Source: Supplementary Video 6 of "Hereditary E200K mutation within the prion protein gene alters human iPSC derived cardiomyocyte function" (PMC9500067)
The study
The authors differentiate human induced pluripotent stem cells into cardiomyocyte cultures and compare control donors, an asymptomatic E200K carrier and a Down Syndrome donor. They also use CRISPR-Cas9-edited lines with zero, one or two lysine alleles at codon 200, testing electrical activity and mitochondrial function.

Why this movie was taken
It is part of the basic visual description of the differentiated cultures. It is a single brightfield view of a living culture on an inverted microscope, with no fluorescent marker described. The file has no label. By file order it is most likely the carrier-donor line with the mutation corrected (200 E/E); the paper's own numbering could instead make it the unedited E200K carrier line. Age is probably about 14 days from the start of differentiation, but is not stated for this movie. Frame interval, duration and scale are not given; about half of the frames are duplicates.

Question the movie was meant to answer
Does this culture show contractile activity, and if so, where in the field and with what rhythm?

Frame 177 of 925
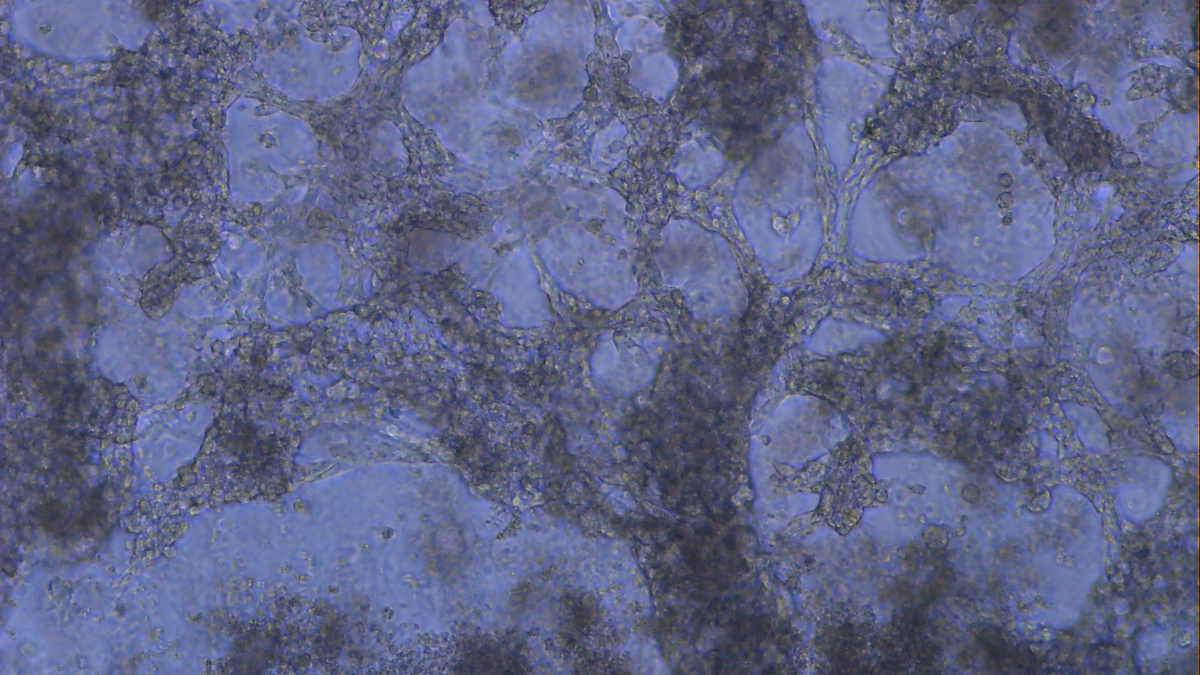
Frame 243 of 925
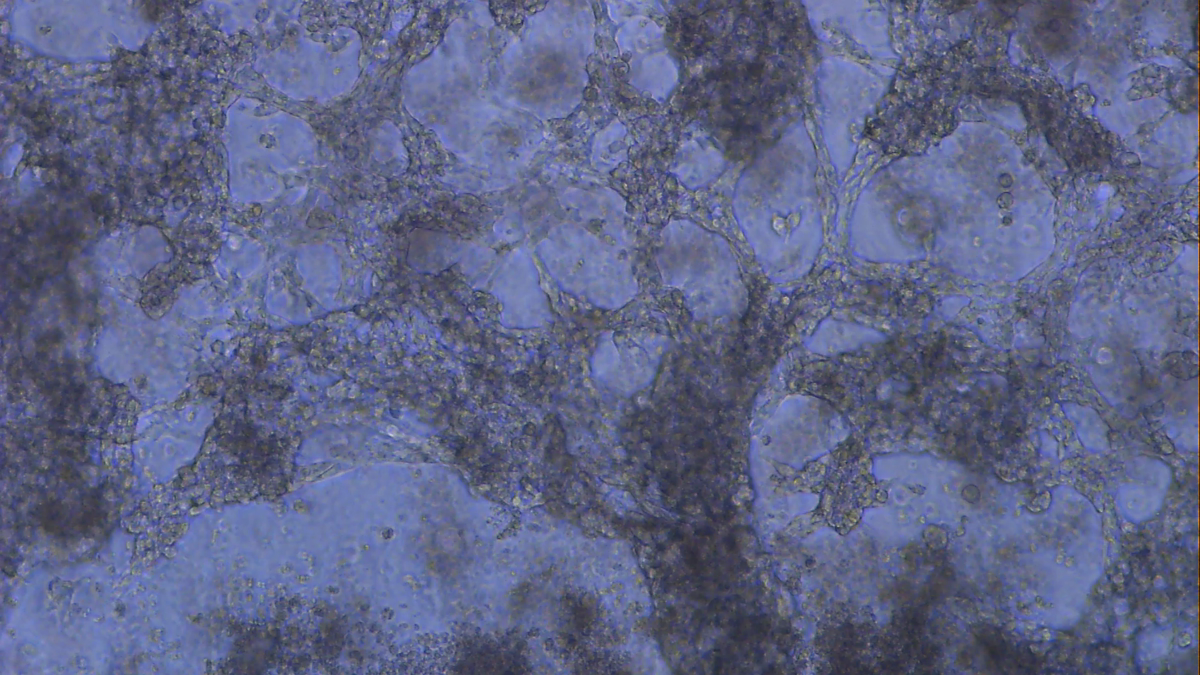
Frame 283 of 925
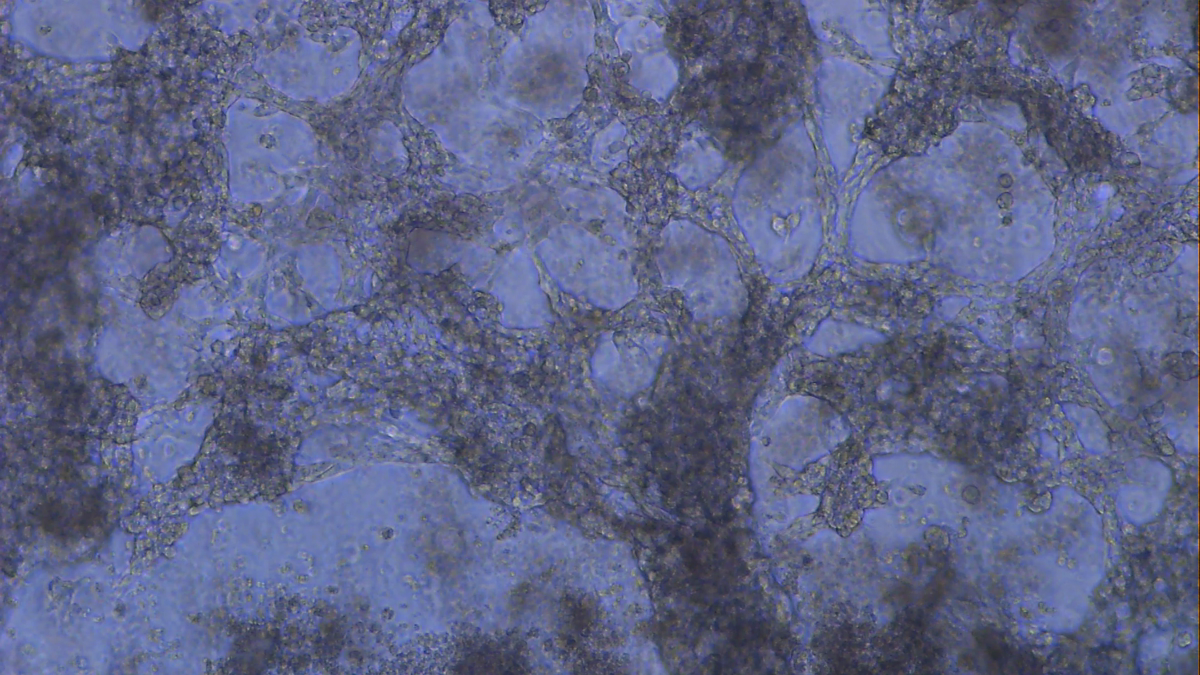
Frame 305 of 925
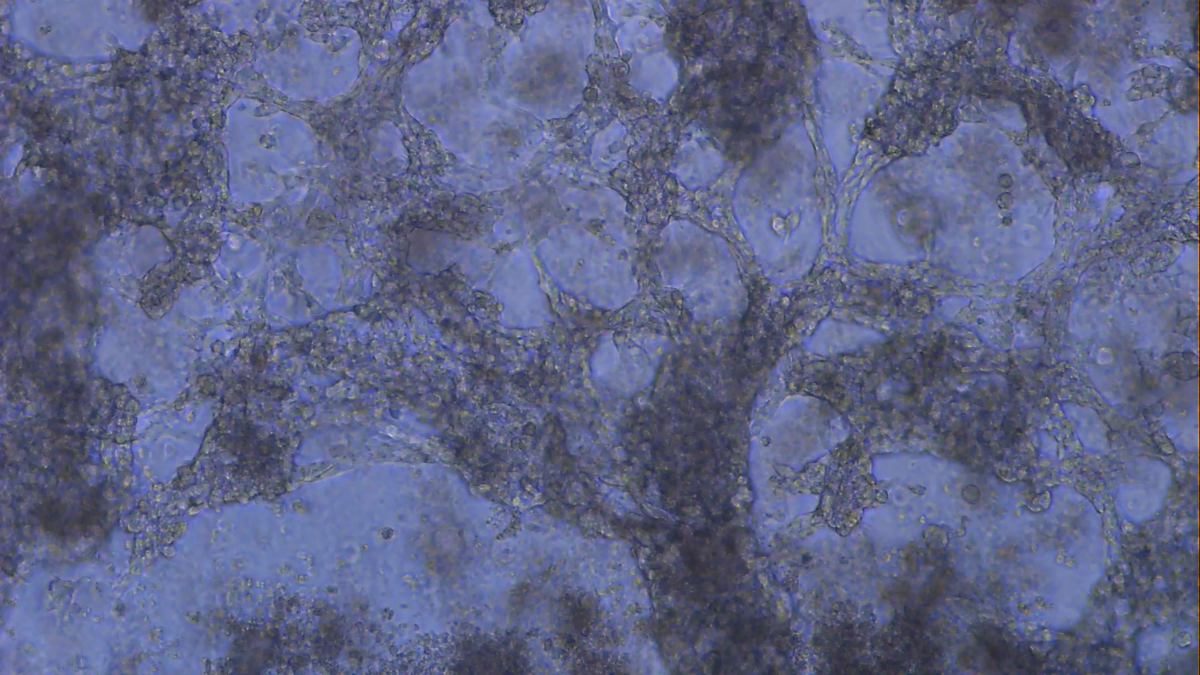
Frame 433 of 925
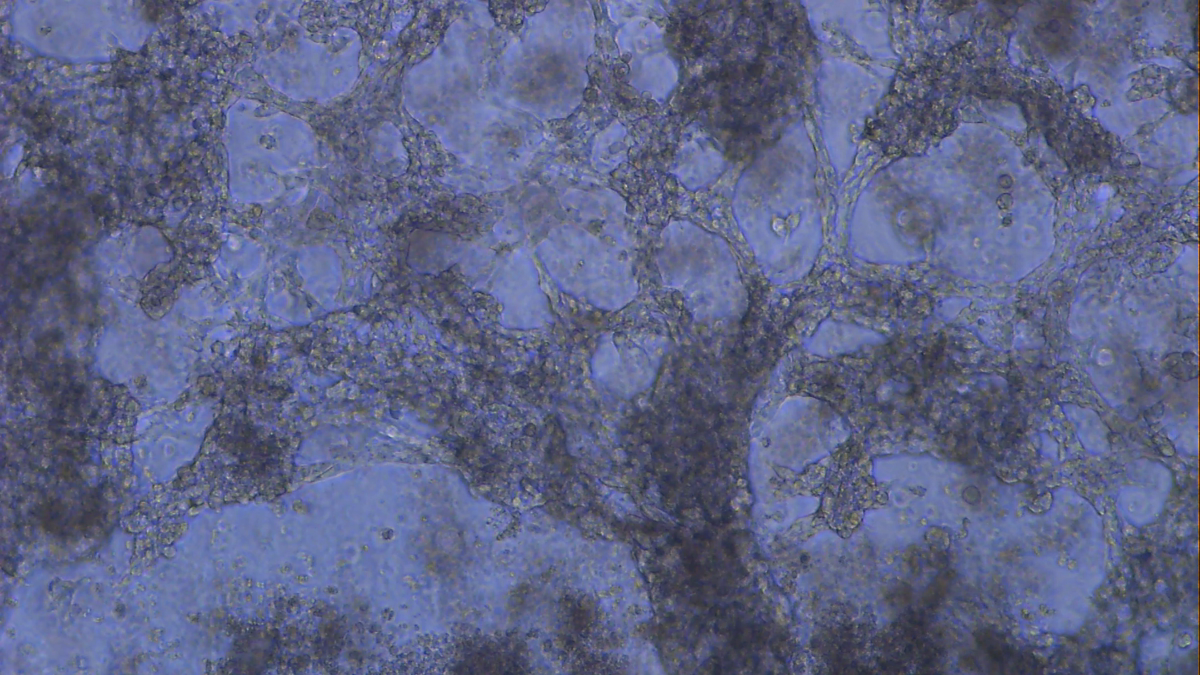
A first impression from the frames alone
Possible near 2:1 coordination between the two beating sites during the train, lost when the network falls silent. The notes call the aggregate independent, but their timings hint at weak interaction. Twitches near 249 (probable, fused with a network beat), 329 and 405 follow every second network beat (starts near 243, 316, 387) by about 6, 13 and 18 frames. The skipped beats are near 282, 351 and 432. The aggregate's gaps shorten from about 82 to 78, 80, 76 and 74 frames, close to two network cycles (about 71 to 73), then lengthen to about 98 and 114 once the train has stopped. Known coupled-oscillator behaviour, in which a weak electrical or mechanical input pulls a slower pacemaker without capturing it, would give this. The growing lag also fits two free oscillators whose periods happen to be near 2:1, so chance is a serious alternative.

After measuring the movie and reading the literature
Second heart-cell pacemaker: apparent 2:1 timing probably coincidence
A small clump at the edge of one culture twitches on its own rhythm, and three twitches in a row followed every second beat of the main network, but the delay grew each time and unlinked clocks do this often enough that no coordination is shown or ruled out.

The decisive tests, pacing, uncoupling and a long recording, cannot be run here, and one train of three twitches has little power: a real 10% speeding would show in about 19% of simulations. So 2:1 coordination is neither shown nor excluded.

What is seen. The main network beats near frame 18, in a train of six from 244 to 433, then at 625 and 863. A small round aggregate at the right edge twitches ten times and is the strongest mover while the network is silent. The supplement names this culture as the unedited E200K carrier line.

Every network beat also drags the aggregate. Its own twitch goes right and up, tow goes right and down. With tow projected out, 6 of 6 isolated twitches score 0.84-1.11, 6 of 6 network-only beats at most 0.30, and the fused frame-249 event 1.27. The reader's timings hold, with 249 the least certain because twitch and tow are largely collinear.

Does the network steer the aggregate? In the train 3 of 3 twitches follow every second beat, but lags grow 4.5, 11.5, 15.5 frames. The gaps (80, 76) exceed two network cycles (73, 72), so the rhythms slide. Free clocks alternate like this in 59-84% of simulations; sliding the train along the real twitch times gives 60%, and 15% with lags as short.

Against my reading, the train gaps of 80, 76 and 74 are short: p=0.048, or 0.024 by shuffling gap order. Both use a position chosen after looking; any three gaps in a row are as short in 16% of shuffles. Shortening also began before the train, network beats at phases 0.39 and 0.42 accompany the shortest and longest gaps (74 and 113), and gaps containing network beats are not shorter overall (p=0.73).

Other movies cannot settle it. Only Video 8 has a clearly separate site, and it shows no phase preference, with contraction and relaxation peaks mixed; Videos 1 and 7 are about one-for-one, Video 2 has switching lags, Video 3 is noisy.

The paper reports irregular intervals from electrode arrays but no relation between two beating sites in the text and figures opened. The nearest result, PMC12900431, already describes entrainment of human cardiac spheroids and modulated parasystole.

My verdict: separate timing is seen in this one aggregate; independence is inferred (about 70%); weak modulation remains possible (about 20%), its cause untested.

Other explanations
(a) Weak electrical or stretch-mediated speeding of the aggregate during the train (about 20%). For: three short gaps (p 0.024-0.048 at the chosen position); every network beat visibly tugs the aggregate; mechanical synchronising of spheroids is published. Against: no fixed lag, opposite outcomes at near-equal phase, earlier onset of shortening, p=0.16 when position is not chosen. Not excluded because power is low.
(b) A shared slow change of excitability, such as temperature, medium or light, speeding both sites (about 5%). For: shortening starts before the train. Against: nothing measured; untestable here.
(c) True 2:1 capture or conduction block (about 3%). Against: growing delay, and the aggregate continues without the network.
(d) Passive towing mistaken for twitches (about 2% for the series). Against: 6 of 6 isolated twitches without a network beat, and the twitch-specific signature at 249, 329, 405 and 873. For frame 249 alone the doubt is larger, because twitch and tow overlap and the separating component is small.

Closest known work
Nearest: PMC12900431 (opened, passages): phase response curves of paced human iPSC-cardiomyocyte spheroids, N:M entrainment, and a modulated-parasystole model with 2:1 locking in patient rhythms. Same: a slower pacemaker receiving a faster rhythm. Differs: controlled stimuli and many cycles; here three twitches and a drifting lag. What is left as new: only a spontaneous, unproven example in one E200K culture.
PMC8313529 (opened, passages): human cardiac spheroids synchronise, probably through mechanical contact alone. Differs: pairs compressed between plates.
PMC8178324 (opened, passages): attached clusters synchronise to longer intervals. Differs: one-for-one and slower; here gaps are if anything shorter.
PMC5684290 (search opening only): model of which cell sets a shared rhythm.

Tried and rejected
Plain frame difference in the aggregate box: network beats tow it as strongly as it twitches, so tow was projected out. The first score gave 0.59 at the 321 network beat because the window leaked into the 329 twitch; with revised templates frames 315-325 give at most 0.13 up to frame 325. Phase concentration in the train (R=0.80, n=3) is reached or exceeded by chance in 18-82% of simulations. A possible third mover at the top right pulls the aggregate the other way near 905 and might explain why tow shape differs between beats (287 and 321 lack the rebound); not resolved. NMF on the other movies mixed sites and compression pulses.

